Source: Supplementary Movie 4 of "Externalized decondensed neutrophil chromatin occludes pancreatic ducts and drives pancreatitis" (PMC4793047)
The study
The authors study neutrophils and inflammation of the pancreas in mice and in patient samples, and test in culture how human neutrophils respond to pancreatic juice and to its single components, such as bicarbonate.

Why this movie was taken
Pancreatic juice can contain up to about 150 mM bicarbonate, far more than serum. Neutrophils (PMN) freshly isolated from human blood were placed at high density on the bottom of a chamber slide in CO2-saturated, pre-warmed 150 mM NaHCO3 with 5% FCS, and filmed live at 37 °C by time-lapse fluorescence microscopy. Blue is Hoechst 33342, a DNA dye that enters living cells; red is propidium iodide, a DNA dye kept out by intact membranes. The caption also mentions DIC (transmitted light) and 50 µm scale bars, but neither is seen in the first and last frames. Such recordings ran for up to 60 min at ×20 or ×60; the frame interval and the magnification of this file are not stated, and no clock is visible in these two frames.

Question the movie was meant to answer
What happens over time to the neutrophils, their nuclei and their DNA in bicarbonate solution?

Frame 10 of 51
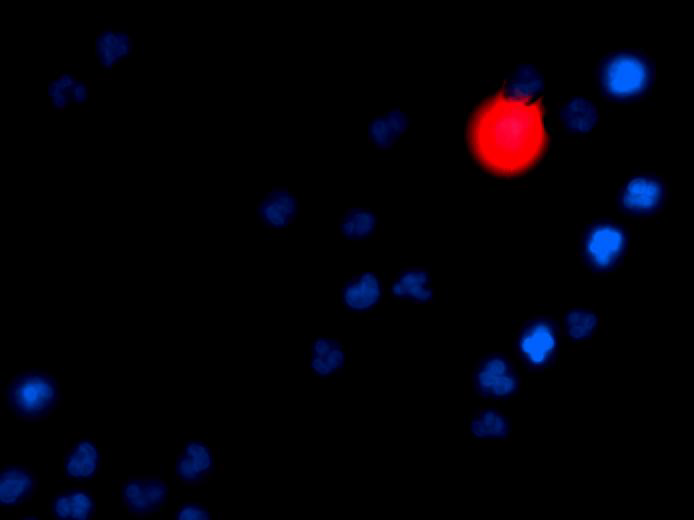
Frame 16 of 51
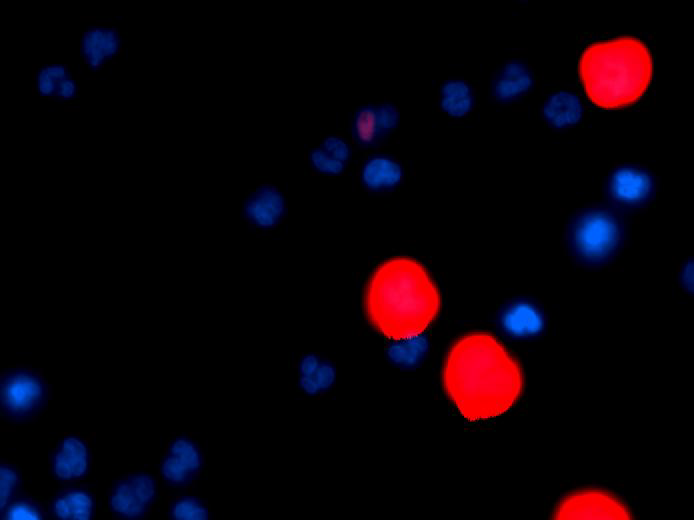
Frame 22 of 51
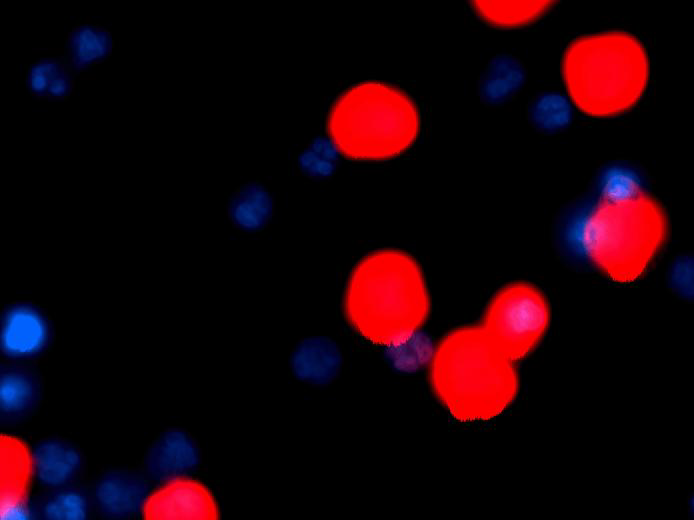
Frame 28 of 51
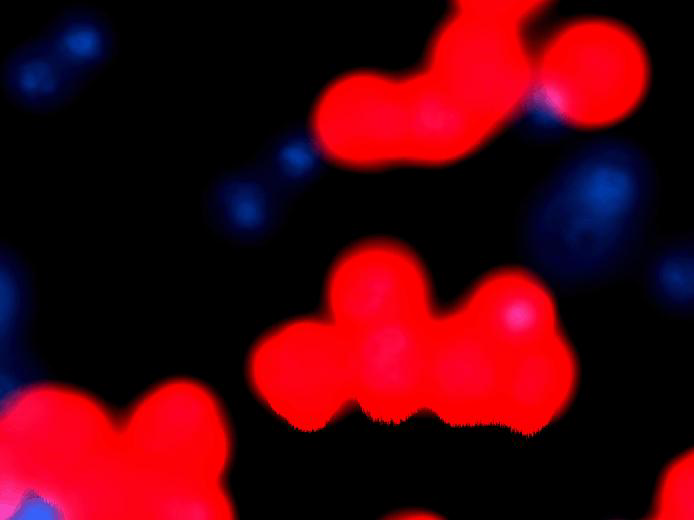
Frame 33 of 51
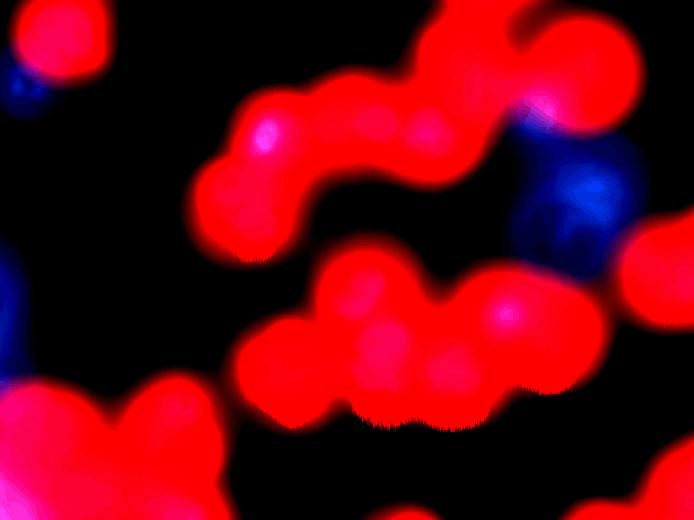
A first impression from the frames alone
Propidium iodide stays in one nuclear lobe for several frames before the rest of the same nucleus fills. Seen: one lobe takes up propidium iodide while the other lobes of the same nucleus still exclude it. In the upper-central cell this lasts about five frames, then the whole nucleus fills within one frame. In the strongly stained cell, dye enters on a side that does not directly face the touching globe. Known: a small dye in the cytosol should reach all lobes quickly unless DNA near the entry site captures it or lobes differ in access. Inference: a small local pore may feed the nearest lobe, or the nuclear envelope may open in one lobe first. Either would make lobes partly independent compartments during death, with a slow leak stage before abrupt failure. The background does not predict this.

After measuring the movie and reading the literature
Death dye sometimes fills neutrophil nuclei lobe by lobe
In 3 of 10 dying human neutrophils whose first staining could be scored, a DNA dye that enters only leaky cells lit one lobe of the nucleus while the rest stayed dark, and in one of them this lasted about two minutes.

What decides the cause could not be tested: these movies carry no membrane dye, nuclear-envelope marker or dye-size series. What is seen is this. In 3 of 10 neutrophils whose first staining I could score, the leak-reporting dye lit one lobe of the nucleus while the rest stayed at background. Two more were one-sided, one was graded, and four were already wholly stained.

Only one cell shows it over several frames. In the upper-central cell one lobe starts as a small spot at frame 14 and climbs (7, 24, 48, 74, 101, 122), while the other stays at background until about frame 16, then reaches 8, 26 and 55 before the whole cell saturates at frame 20. At about 30 s per frame, inferred from the 150 s spacing of the paper's stills, that is about 1.5 minutes strictly one-lobed and 2-2.5 minutes dominated by one lobe. The cells at frames 5 and 11 show it in one frame each (lobe means 81 and 79 against about 3). All three are unsaturated. In the printed transmitted-light still, the frame 11 cell is one round cell with the spot inside.

Several parts of the first description fail. The second lobe rises before the jump; the wedged cell is graded and contaminated by glow; entry away from the touching globe is not supported. Movie 2 repeats one-sided onset by eye in 5 of at most 19 selected cells, which is not a rate. The other movies could not test it, and there is no bicarbonate-free control.

My best guess is ordinary: a local leak in the outer membrane, with the nearest DNA catching scarce dye first. A model with assumed sizes gives 97-100% of dye to a lobe facing a leak within 1 um, and down to 60% for a leak set sideways. It shows the idea is sufficient, not that it is true. Against it, the second lobe overtakes the first in rate by frame 19 (+29 against +21) while the first is not full, so a fixed leak is not enough; and the frame 11 lobe is rim-like. Lobe-specific envelope opening remains possible: lamin B1 surrounds separate lobules and tears locally in another form of NETosis (PMC6138659). But so small a dye should pass an intact envelope.

The source paper prints the spots in Supplementary Fig. 9D without comment. Searches of titles and abstracts found no report of one-lobe-first entry.

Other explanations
1. Nuclear envelope opens in one lobe first, after dye enters the cytosol (about 15%). For: lamin B1 surrounds single lobules and tears on at least one site in PMA-treated neutrophils. Against: propidium iodide is small enough for intact nuclear pores (established knowledge). Test needed: envelope marker; cannot be run.
2. A lobe pushed out and stained from outside (about 7%). For: compact stained lobes, rim-like at frame 11. Against: frame 11 spot lies within the cell outline in a printed DIC still; upper cell starts from a spot inside the lobe. Only one cell was checked in DIC at onset.
3. Separate fragment or neighbour (about 3%). Against: three lobes seen one frame earlier (frame 11 cell), halves co-move and saturate together (upper cell). Not excluded by history for the frame 5 cell.
4. Display artefact (about 4%). Against for the three strict cells: unsaturated, away from globes, >20:1. Applies to the wedged cell and the frame 19 haze.
The remainder (about 6%) is left to causes not listed.

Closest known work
Nearest opened: PMC6138659 (passages), PMA-induced NETosis in human neutrophils. Same: lamin B1 encloses individual lobules and tears at one or more sites; the membrane rupture point relates to nucleus-membrane proximity. Differs: chromatin swells before membrane rupture, and the passages read do not describe lobe-by-lobe entry of an impermeant dye. Left as new: only the sight of one lobe staining first in 3 of 10 bicarbonate-treated cells.
Not opened: PMC5861730 (charged small-molecule transport after electropermeabilization), a relative in leak-limited uptake; PMC5423591 (live imaging of NETosis inducers); PMC12373509 (diffusion fronts in DNA condensates), a physical analogue. The searches cover titles and abstracts only and do not show absence.

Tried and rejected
Neighbouring cell: rejected for the frame 11 and upper cells. Glow or saturation as the whole cause: rejected for three cells, accepted as a contaminant for the wedged cell. Entry away from the globe: not supported. 'Five frames, then all in one frame': rejected. My earlier wording that the near DNA soaks up dye 'until it fills': withdrawn, the left lobe was not full when the right began to rise. A slow leak stage as a general rule: withdrawn, seen over several frames in 1 of 10. Automated onset list in Movie 2: counts drifting cells repeatedly, no rate given.

